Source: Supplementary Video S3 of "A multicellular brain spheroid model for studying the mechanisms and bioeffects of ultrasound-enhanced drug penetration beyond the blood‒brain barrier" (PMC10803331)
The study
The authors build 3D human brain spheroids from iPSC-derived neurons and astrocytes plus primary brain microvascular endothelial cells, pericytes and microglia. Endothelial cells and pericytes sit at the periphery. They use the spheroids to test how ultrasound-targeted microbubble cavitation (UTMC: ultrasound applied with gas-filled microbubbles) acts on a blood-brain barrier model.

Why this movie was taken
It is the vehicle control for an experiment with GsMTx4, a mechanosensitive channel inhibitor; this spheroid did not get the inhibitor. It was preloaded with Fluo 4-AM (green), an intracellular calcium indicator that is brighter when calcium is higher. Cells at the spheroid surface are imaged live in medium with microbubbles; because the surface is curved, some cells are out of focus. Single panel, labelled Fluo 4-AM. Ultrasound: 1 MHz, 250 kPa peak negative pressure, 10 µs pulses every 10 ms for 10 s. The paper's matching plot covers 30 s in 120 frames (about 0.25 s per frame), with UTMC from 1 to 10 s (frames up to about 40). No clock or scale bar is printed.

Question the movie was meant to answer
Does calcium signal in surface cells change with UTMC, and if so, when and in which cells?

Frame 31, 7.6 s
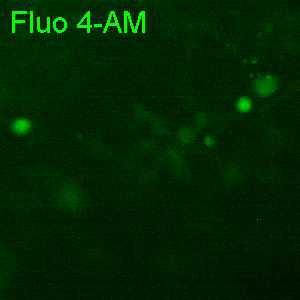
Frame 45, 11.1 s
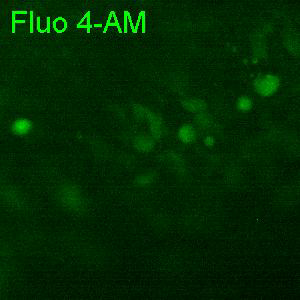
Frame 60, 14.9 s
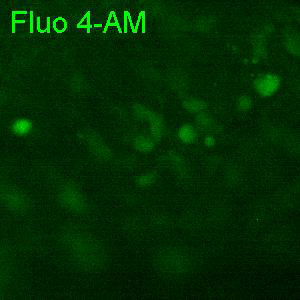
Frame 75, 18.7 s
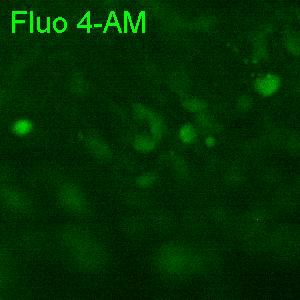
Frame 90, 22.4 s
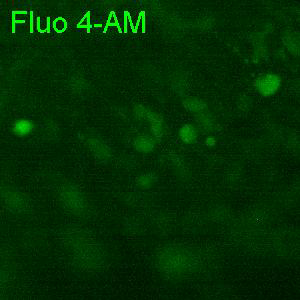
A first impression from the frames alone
One bright body loses its signal gradually while its immediate neighbour gains calcium. Seen: the body dims from about 6 s and is almost gone by 22.4 s, keeping its outline for most of that time, while the distant bright body stays bright. Its neighbour rises from 6 s and is nearly at plateau by about 9-10 s. The two start together but have different time courses, so simple dye transfer does not explain the neighbour. Inference: one bubble may have acted on both, with a slowly leaking, unsealed wound in one and calcium entry in the other; the leaking cell could also release ATP onto its neighbour. A smooth decline rather than a sudden drop suggests small or few pores. Recovery of initially high calcium remains possible.

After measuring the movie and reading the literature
Bright body fades as the adjacent cell brightens
When ultrasound appears to start acting, one of nine initially bright bodies on the spheroid surface is nudged and loses almost all its green signal by the end of the 30 s movie, probably by leaking dye, while calcium rises in the cell beside it; whether one causes the other is untested.

What would settle the cause is missing: no propidium iodide or calcium-insensitive dye in this movie, no bubble image, no run without ultrasound. So the event is seen, its mechanism inferred.

Of nine spots bright at the start, one loses its signal; none of the other eight does. This small round body is steady for nearly 6 s. At frame 24 it is displaced, and within three frames it begins to dim, reaching half by 10.8 s and about 6% by 30 s. Its width stays at 12 px and it is not clipped; the distant bright body is essentially stable. Bleaching, saturation and defocus do not explain it. The fractional loss rate climbs over about 3 s, then stays at roughly 0.14-0.19 per second to 18 s, so the decay is not a single exponential from onset.

I judge membrane failure with Fluo-4 loss most likely, about 70%. S4 gives one related event among 27 bright spots: a dim body flashes, then falls below its own baseline. Calcium recovery should not do that. But S4 differs in starting level, flash and speed, and its field shifts at that moment, so it shows that such loss can occur here rather than what happened in S3. Calcium recovery remains possible for the S3 body.

The adjacent cell rises at frames 26-27, and its facing side fills first. Loss and rise cannot be ordered at this frame rate; my earlier half-second delay is withdrawn. Three measurements count against the body driving its neighbour. Cells 71-195 px away begin earlier, at frame 25, and onset is unrelated to distance (n=19, p 0.47). Of eight cells tested, three have waves pointing away from the body at cosine above 0.9 and three point toward it, which is near chance. In S4 the nearest clear responder rises about 1.3 s after the flash. Direct bubble action is the simpler account; release from the body gets about 15%.

The source paper plots only spheroid means (Fig. 4B), and its viability means (Fig. 3C and S2) cannot speak to one body. No passage read reports a fading cell. Fluo-4 leakage from over-porated endothelial cells is already described in PMC13139967, and ATP release in PMC12111609. What remains is one resolved decay in a 3D spheroid beside one polarised response: an ordinary event of a known kind, with modest interest.

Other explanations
1. Calcium recovery in a body that began high: about 15%. For: smooth decay, no flash in S3, no calcium-insensitive dye. Against: starts at displacement while other cells rise; falls close to background.
2. Tilt, detachment or leaving focus: about 10%. For: it drifts 2-2.6 px. Against: FWHM constant.
3. Bleaching, saturation, splice: <2%.
4. Remainder: about 3%, unknown. Separately, about 15% that the body is dye-bearing debris and not a cell; loss of dye would still hold.
Neighbour response:
5. Direct bubble or streaming action, shared with the body or independent: about 75%. For: cells 71-195 px away start at frame 25, before this neighbour, so direct action happens anyway. Against: no bubble image.
6. ATP or another substance released by the body: about 15%. For: near side first, cosine 0.98. Against: onset unrelated to distance (Spearman 0.17, p 0.47, n=19); 3 of 8 cells tested have waves pointing away from the body at cosine >0.9, which chance gives with P about 0.09, and 3 of 8 point toward it; chance of one cell at >=0.98 is 0.064; in S4 the nearest clear responder (edge 30 px away) rises at frame 33, about 1.3 s after the flash; order of loss and rise unresolved.
7. Dye transfer: about 5%. The neighbour plateaus at about 9 s while over half the body's signal remains.
8. Coincidence of position: folded into 5.

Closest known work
Nearest, opened: PMC13139967 (passages; 2026). Fluo-4 plus PI in bEnd.3 monolayers with ultrasound and microbubbles; in strongly PI-positive regions calcium peaked then fell 'likely due to fluo-4 dye leakage from excessive membrane poration'; it also discusses intercellular calcium waves. Same: Fluo-4 loss attributed to leakage under microbubble ultrasound. Differs: monolayer, 0.5 MPa long pulses, PI measured, no initially bright body. What remains new here: only a resolved decay curve from one already bright body on a 3D spheroid at 250 kPa, and one adjacent cell filling from the facing side.
PMC12111609 (passages): sonoporated and dead HUVEC release ATP; release rate peaks at 4 s.
PMC8058710 (passages): cavitation calcium response through ATP and P2X; cites spread to neighbours.
PMC7933147 (passages): calcein as uptake tracer, not efflux. PMC7823641 (no match).
PMC7589565, PMC5640625: abstract openings only.

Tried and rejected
Saturation, bleaching, defocus, repeated frames. Single exponential from onset. Body as source of a field-wide wave: no onset-distance relation. Near-side-first filling as specific to the failing body: 3 of 8 cells point away from it at cosine >0.9, P about 0.09. Secure 0.5 s delay: withdrawn after the near-third test. S4 neighbour pairing: not found; several S4 'risers' at frames 28-29 coincide with the field shift and were not counted. Halo as dye plume: one-sided and matched by a control ring. PI rate in S2 (tau about 183 frames) not used as a comparison because its clock is unknown.

